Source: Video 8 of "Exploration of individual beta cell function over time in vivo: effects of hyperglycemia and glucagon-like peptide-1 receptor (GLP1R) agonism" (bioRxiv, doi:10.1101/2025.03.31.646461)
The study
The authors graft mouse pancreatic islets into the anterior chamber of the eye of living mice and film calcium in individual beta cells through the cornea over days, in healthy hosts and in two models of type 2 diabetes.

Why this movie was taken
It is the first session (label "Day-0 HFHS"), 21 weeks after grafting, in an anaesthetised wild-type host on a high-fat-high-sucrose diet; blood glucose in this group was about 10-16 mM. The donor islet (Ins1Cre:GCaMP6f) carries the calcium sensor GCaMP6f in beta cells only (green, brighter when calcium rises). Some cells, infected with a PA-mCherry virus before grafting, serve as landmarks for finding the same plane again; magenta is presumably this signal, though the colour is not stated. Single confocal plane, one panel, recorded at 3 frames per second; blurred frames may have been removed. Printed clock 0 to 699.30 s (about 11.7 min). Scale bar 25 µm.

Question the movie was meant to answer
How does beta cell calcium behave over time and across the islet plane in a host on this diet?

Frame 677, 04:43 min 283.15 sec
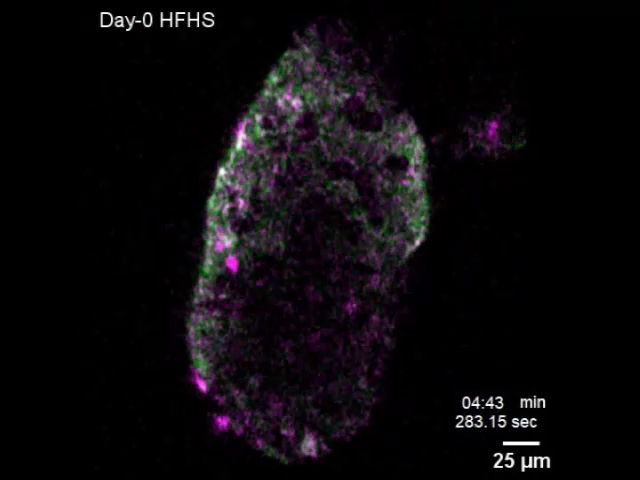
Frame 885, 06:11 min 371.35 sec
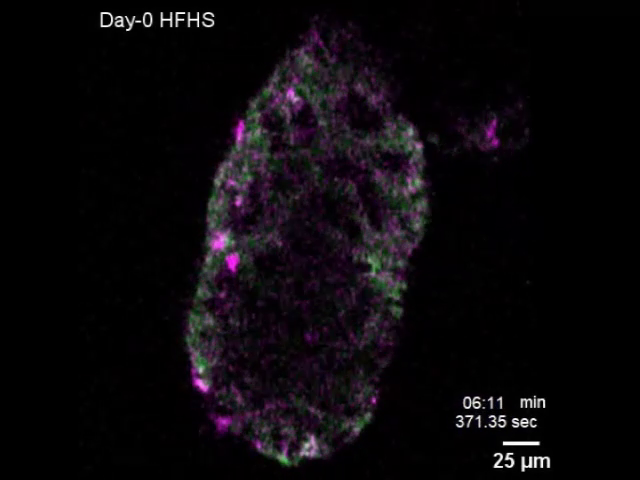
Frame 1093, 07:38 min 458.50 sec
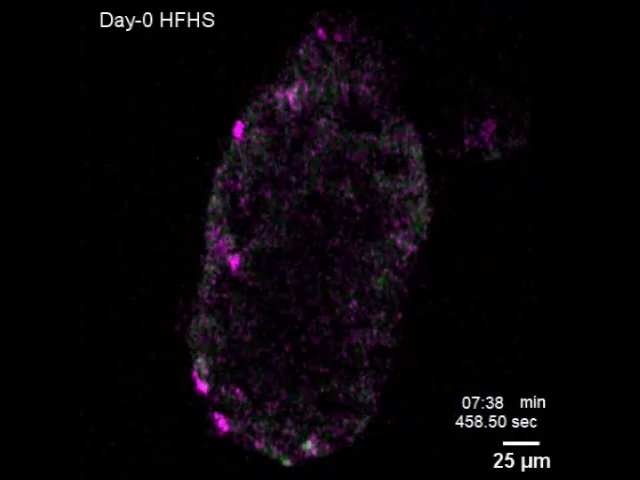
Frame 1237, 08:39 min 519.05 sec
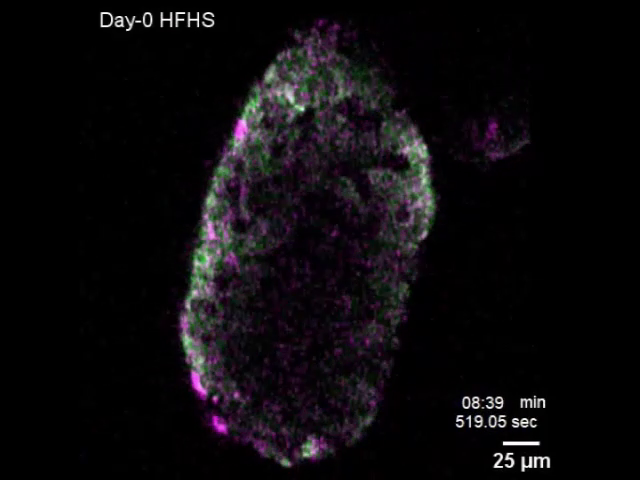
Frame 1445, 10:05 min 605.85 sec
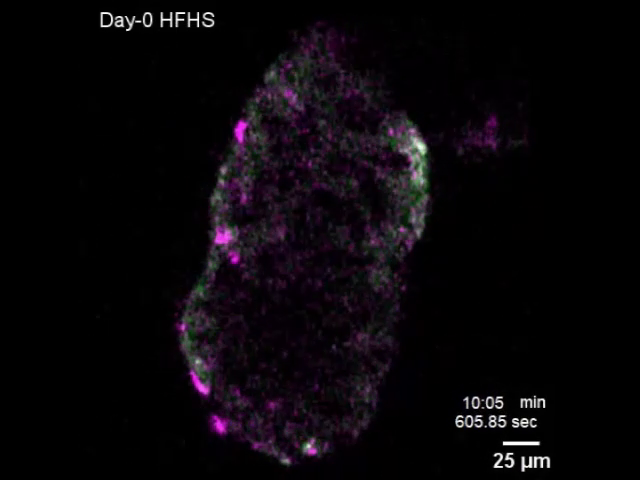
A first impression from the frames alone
Fast calcium waves may wax and wane in groups, as in compound bursting. The notes and sheets show the wave train is not uniform. It is silent near 190-228 s, closely spaced at 270-385 s, sparse and weakly recruiting at 390-490 s, large and regular at about 497-598 s, then weaker, with a long gap at 670-688 s. The two strong groups lie roughly 200 s apart. In other islets, a slow metabolic rhythm lasting minutes can group fast electrical bursts (established knowledge). My inference is that a slow drive modulates excitability here and that the opening raised phase could be an extreme cycle. The summary lists the phases but does not treat them as a second rhythm. Only about two cycles are visible.

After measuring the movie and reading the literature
Fast calcium waves ride on slow islet rhythm
In one grafted islet in a mouse on a fatty, sugary diet, fast calcium waves speed up, grow and then thin out together over about four minutes, which resembles the well-known mixed (compound) oscillations of islets, although only two clear groups were filmed and the cause was not measured.

No test here can show the cause, and two wave groups cannot prove a rhythm. What is seen is the grouping, in one islet and one session. The slow part of the rim signal crests at 59, 336 and 563 s with lulls at 205, 444 and 675 s. The last two crests are 227 s apart, and 131 small tiles give the same median. Within each group the waves quicken, grow and spread, then thin out. At the islet top the interval runs from 23 s to 12 s, up to 37 s, down to 17 s and back to 27 s. Shuffled intervals rarely or never match this in 2 of 4 regions; one is borderline and the upper right rim fails. Nine of nine waves at 287-407 s recruit 83-98% of tiles, three of three at 444-498 s only 40-63%.

Could the microscope do this? Focus was adjusted by hand, and in the third group the islet widens and landmarks fade, so part of that group's brightness and spread may be movement. Focus cannot change when waves occur, and the second group has a steady plane. The opening raised phase lies in a different plane; calling it an extreme cycle is inference.

The pattern resembles mixed or compound oscillation, fast bursts on a minutes-long cycle usually ascribed to metabolism. The nearest paper opened reports fast, slow and mixed patterns in the living, isoflurane-anaesthetised mouse pancreas, mixed being commonest, with matching periods. Slices show fast waves crowding at slow maxima, and eye grafts on a Western diet have been split into fast and slow bands. The proposed mechanism is plausible but unmeasured: glucose, anaesthetic depth or nerve input could also supply the slow drive.

Repeats are few. One of five other movies, the same islet at day 7, shows a weaker modulation near 230 s. The same islet at day 1 does not, and the vehicle panels show no slow sinusoid, although their small peaks are serially correlated. A chow islet and the Exendin-4 panels have slow raised phases with too few waves to test. Nothing marks the rhythm as a mark of the diet.

The paper plots this trace with the groups visible (Fig. 2H(i)) but describes only abortive waves and low connectivity. What is left is one new setting, and a caution not yet tested: connectivity from a 12-minute film may depend on the slow phase caught. Longer records with glucose and anaesthesia logs, two islets per eye and a metabolic sensor would decide. Real, but ordinary.

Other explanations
1. Focus or tissue motion as the whole cause: about 0.05; contributor to amplitude and recruited area in group 3: likely. FOR: hand-adjusted focus; in group 3 two landmarks fall to about 0.2-0.5 of their usual strength (read from the plot), the islet widens about 10 px and lull images correlate only 0.54-0.70 with the 190-230 s silence. AGAINST: lull images of group 2 stay at 0.81-0.92 with neighbouring windows, and wave times are independent of focus. 
2. Extrinsic slow drive (blood glucose, isoflurane depth, nerve or blood flow), including ringing after a large opening transient: about 0.2. FOR: intact host, no published glucose or anaesthesia trace, tissue shift in group 3. AGAINST: spacing lies in the known intrinsic range; group 3 is not smaller than group 2 (51.6 against 47.3), against simple damping. Not separable here. 
3. Irregular drift in excitability without a second oscillator: about 0.15. FOR: only two groups; upper right rim fails the shuffle test; day 1 shows none. AGAINST: ordered intervals at top and core, which reject random order but do not prove a rhythm.

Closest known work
NEAREST: PMC8289414 (passages opened): intravital mouse pancreas under isoflurane; fast, slow and mixed oscillations in control islets, mixed the most common; slow period about 1-10.3 min, fast about 4-31 s. Same pattern and range; differs in native pancreas, after glucose injection, no fatty diet.
PMC8021717 (opened): slices; fast oscillations densest at slow maxima, clearer at 8 than 12 mM glucose; slow layer more global. Same phase relation, in vitro.
PMC11343800 (opened): eye grafts in Western-diet mice; fast (6-60 s) and slow (60-600 s) bands, slow period and amplitude altered by diet. Same preparation class; the passages read do not describe wave grouping.
PMC8397709 (opened): same laboratory, eye grafts on HFHS diet, waves sorted into classes; the passages read show no slow grouping.
PMC5573301, PMC3332096, PMC2793028, PMC5549769: seen in search only, not opened.
LEFT AS NEW: one example, in an eye graft in an HFHS host, of wave interval and spread changing with the slow phase.

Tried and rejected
Spectrum as proof of a period: rejected, the dominant bin is half the record. Bleaching: rejected, signal returns. Saturation: at most 0.24% of islet green pixels. Display scaling: background flat near zero. Sharpness index as a focus measure: rejected, it follows calcium inversely. Magenta as a motion control: limited, the red display channel carries much of the green signal. Opening plateau height: not comparable, plane differs. Diet specificity: not supported, chow day 0 also has a gap and a plateau. Serial correlation in vehicle panels (p 0.004, 0.038): not taken as a rhythm because the signal range is small and the sinusoid test fails, but it weakens serial correlation as evidence.

